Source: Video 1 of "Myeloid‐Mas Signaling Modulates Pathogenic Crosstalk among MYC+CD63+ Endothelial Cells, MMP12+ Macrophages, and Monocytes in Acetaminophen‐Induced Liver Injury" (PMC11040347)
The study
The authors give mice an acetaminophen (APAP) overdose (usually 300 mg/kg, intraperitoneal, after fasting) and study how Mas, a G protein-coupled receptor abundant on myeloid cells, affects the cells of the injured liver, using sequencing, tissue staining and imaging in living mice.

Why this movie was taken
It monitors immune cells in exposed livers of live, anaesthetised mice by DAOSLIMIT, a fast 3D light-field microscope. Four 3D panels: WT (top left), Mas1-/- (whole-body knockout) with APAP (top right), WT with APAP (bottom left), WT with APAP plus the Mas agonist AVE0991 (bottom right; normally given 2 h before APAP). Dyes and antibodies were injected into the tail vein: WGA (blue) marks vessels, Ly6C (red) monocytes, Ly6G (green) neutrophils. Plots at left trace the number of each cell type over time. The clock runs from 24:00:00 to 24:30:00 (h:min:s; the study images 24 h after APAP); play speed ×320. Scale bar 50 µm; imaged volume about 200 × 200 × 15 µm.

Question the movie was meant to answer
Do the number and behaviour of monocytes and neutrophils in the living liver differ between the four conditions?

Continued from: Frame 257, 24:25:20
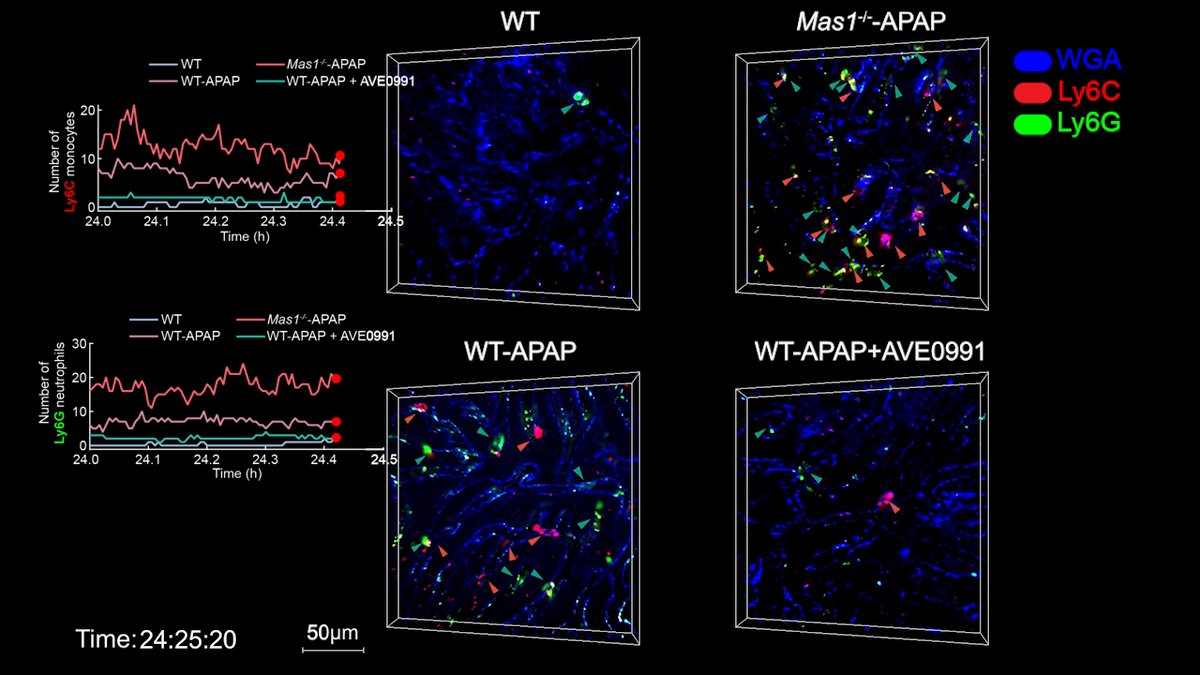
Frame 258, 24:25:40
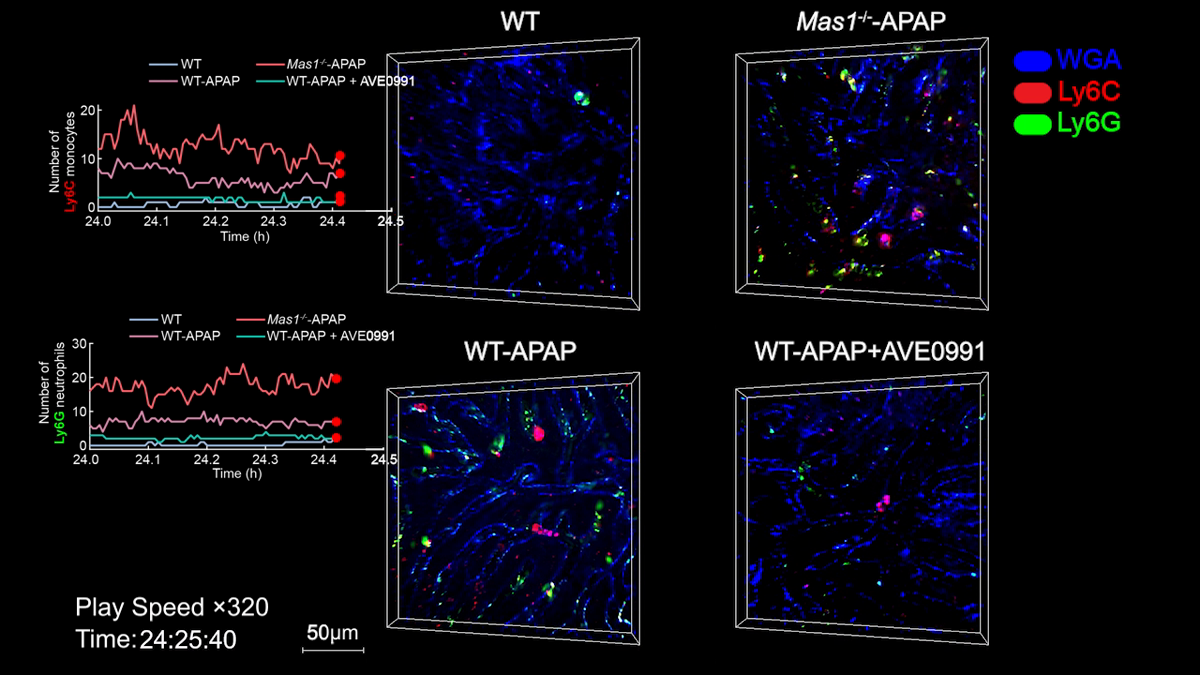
Time resumes, and over these 20 s the recruited leukocytes remodel more than they move. The AVE0991-treated liver's lone monocyte changes from a main body with small lobes into two similar joined parts, its Ly6C signal shifting only a few micrometres toward the side where the lobes lay. This weakly suggests that they were leading protrusions into which the cell body is flowing, probably by actomyosin contraction, but so short a step could also be a shape change without net migration.

In WT-APAP, the elongated Ly6C cell stays about 20 µm long but becomes a compact body with a beaded extension, perhaps a thinning tail squeezed along the sinusoid. The larger Ly6G cells there, the two main Ly6C cells in the Mas1-/- liver and the uninjured WT neutrophil all hold position, so these cells persist. The count traces have not yet advanced, so they cannot show exchange over this step.

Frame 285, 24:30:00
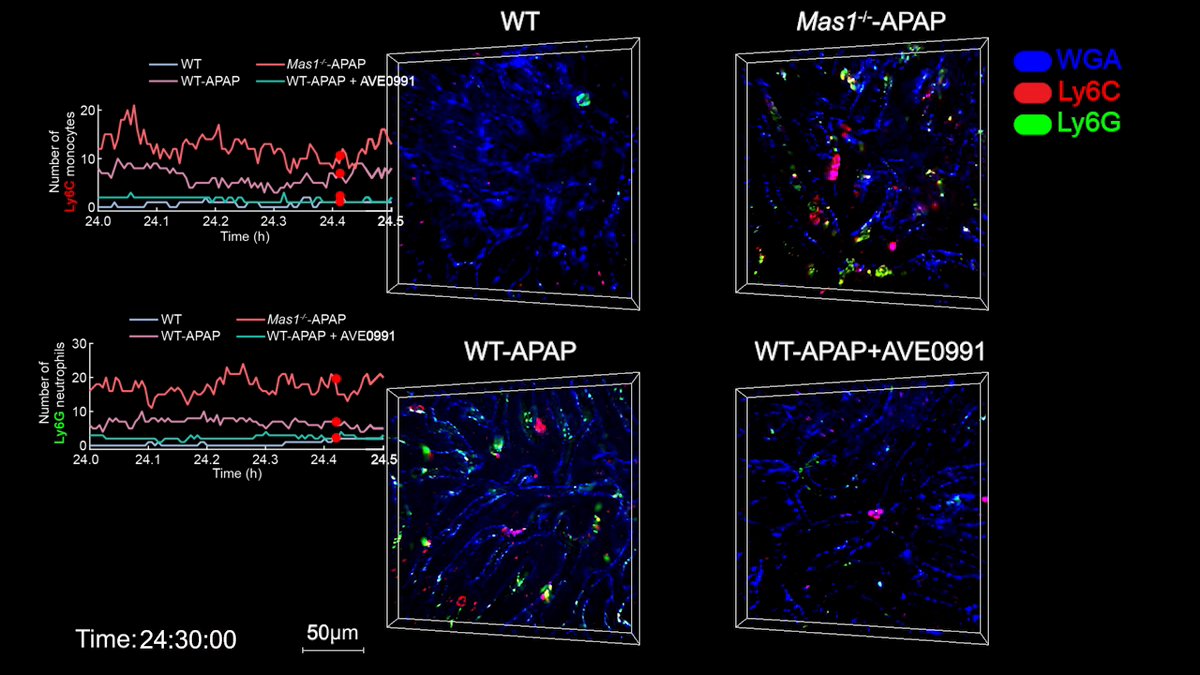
A recruited monocyte crawls into view in the Mas1-/- liver as others resume migration. It appears by 24:27:20 and moves about 20 µm by 24:30:00, lengthening from about 9 to 24 µm as if squeezing along a sinusoid, while one of the two main lower Ly6C cells fades. Monocytes reach about 16; neutrophils dip to about 13 and recover to 20. The new cell is mainly Ly6C, so double-counted neutrophils cannot explain all of this rise.

In WT-APAP, the elongated monocyte travels about 25 µm with its compact body ahead, supporting the idea that its beaded extension was a trailing tail. A ring-shaped Ly6C cell brightens at 24:26:20 near where the separated body had faded, lingers until 24:27:40, then covers about 45 µm in a minute before stopping. That exceeds the 9–17 µm/min reported for monocytes patrolling several small vessels (PMC5742122), so if it is one cell throughout, it probably loosened its hold, was partly carried by flow and re-adhered. WT-APAP monocytes briefly outnumber those in Mas1-/- near 24:26. The larger Ly6G cells stay, though their count falls to about 5.

The AVE0991 monocyte shifts only about 10 µm; a second Ly6C body and a Ly6G signal appear there at the last time point, so arrivals continue. The uninjured WT neutrophil remains, now for roughly 9 min. Crawling and arrest are not confined to one injured condition, and single fields cannot show whether Mas limits recruitment directly.

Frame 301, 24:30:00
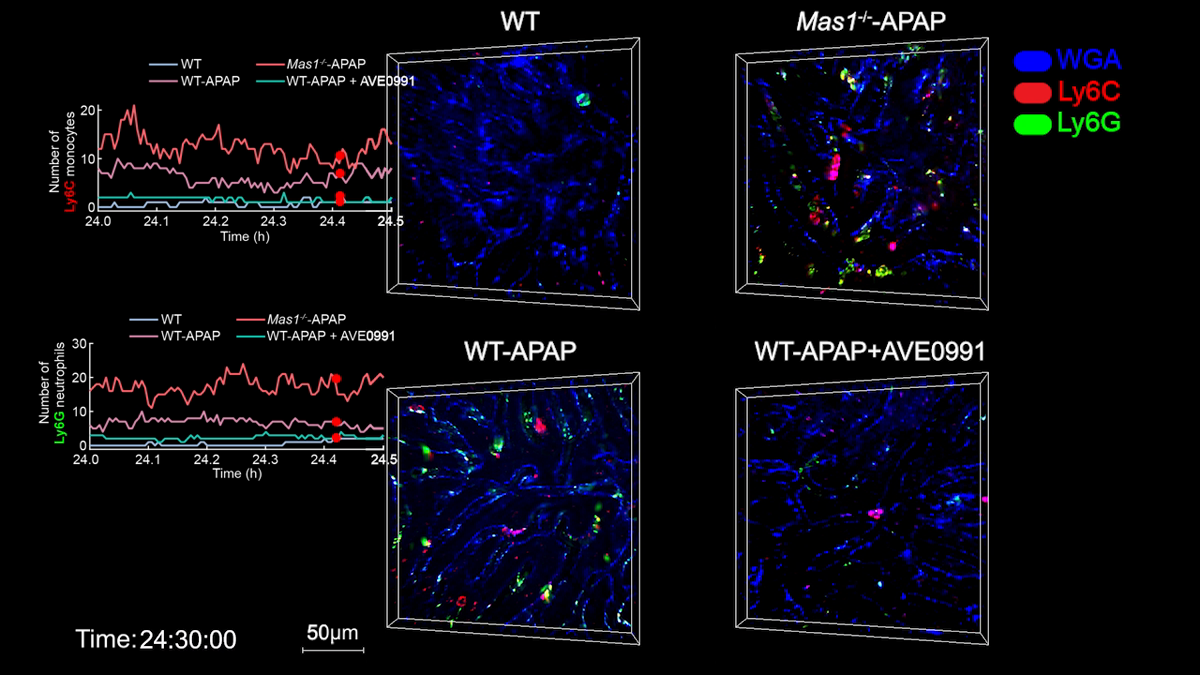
The livers show no new behaviour: the clock stays at 24:30:00 and the recruited cells keep their shapes and neighbours, so crawling, arrest and exchange cannot be judged.

The completed traces do show that the injured livers were near a balance of arrival and loss. Mas1-/- monocytes start near 12 and end near 13, with neutrophils going from about 16 to 20; WT-APAP monocytes begin and end near 8, after a mid-period low of about 3, and its neutrophils near 5. Individual cells came and went, yet neither population climbed or cleared steadily. The Mas1-/- excess was therefore probably established largely before imaging, through more recruitment, longer retention or greater injury. Its neutrophil trace stays above WT-APAP throughout, whereas the monocyte traces briefly cross near 24:26. Uninjured WT neutrophils rise from none to about two, close to the two or three in the AVE0991-treated liver, perhaps through surgical exposure. That late overlap limits what the low AVE0991 count alone can say about treatment.

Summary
After APAP overdose, dying hepatocytes are known to release signals that draw blood monocytes and neutrophils into liver sinusoids. At 24:00:00 the injured livers already hold these cells, most in Mas1-/-, fewer in WT-APAP, few with AVE0991 and almost none in uninjured WT. Over 30 min, individual cells come and go without either population steadily climbing or clearing. Mas1-/- monocytes peak near 21 by 24:05:40 and end near 13; its neutrophils reach about 24 by 24:18:00 and end near 20. Monocytes alternate between crawling and arrest: the AVE0991 cell advances about 35 µm by 24:05:40, pauses until about 24:14:40, then turns back along its path and is about 10 µm from its starting point at 24:23:20. A Mas1-/- monocyte crawls about 60 µm between 24:12:20 and about 24:16:20, overlapping a Ly6G body on the way. In WT-APAP, a long Ly6C signal divides at about 24:24, probably two monocytes in single file, while larger neutrophils mostly hold position, consistent with firm adhesion. A neutrophil settles in uninjured WT at 24:20:40 and stays. Between 24:25:40 and 24:30:00, one WT-APAP monocyte travels about 25 µm, a ring-shaped Ly6C signal advances about 45 µm in a minute, and a Mas1-/- monocyte crawls into view. The turning views at 24:25:20 stop time and show no behaviour.

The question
Partly. Cell number differs: neutrophils stay highest in Mas1-/- (about 11–24), above WT-APAP (about 4–10) and the AVE0991-treated and uninjured livers (about 0–4). The 24:00:00, 24:25:20 and 24:30:00 frames and complete traces show this. Monocytes rank similarly for most of the time, but the Mas1-/- and WT-APAP traces briefly cross near 24:26, and double-labelled cells may inflate the Mas1-/- count. One of the two neutrophils marked with AVE0991 at 24:25:20 is a small fixed spot, and AVE0991 and uninjured WT overlap late. Behaviour is not clearly separated: turnover looks greatest in Mas1-/-, but crawling and pausing occur in every injured condition, and too few treated cells are visible to compare. One small field each cannot establish an effect of Mas or its mechanism.

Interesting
1. Many Mas1-/- leukocytes carry both Ly6C and Ly6G. Several keep the two signals together as the volume turns and are probably neutrophils with some Ly6C, but one Ly6C cell merged with a Ly6G body for about a minute and then moved on, so some are passing encounters; moderate confidence. Flow cytometry with CD115 and CX3CR1, or higher-resolution imaging in monocyte-reporter mice, would separate these.

2. The AVE0991-treated monocyte crawls, pauses for minutes and makes a U-turn. The reversal is clear, but this is one cell; local adhesion, a changing chemokine cue, flow or contact with a Kupffer cell could cause it. Hairpin turns are known in patrolling, Ly6C-negative monocytes of other vessels (PMC5742122). Tracking many cells with Kupffer cells and flow labelled, with and without LFA-1, Mac-1 or CCR2 blockade, would test this.

3. Small puncta with Ly6G and WGA signal line WT-APAP sinusoids and are sparser with AVE0991. They could be neutrophil fragments, or antibody taken up by endothelium or Kupffer cells, which share blood clearance in the liver (PMC8542980); their identity is uncertain. Isotype controls, neutrophil depletion, a genetic neutrophil reporter, and endothelial and Kupffer markers would distinguish these.

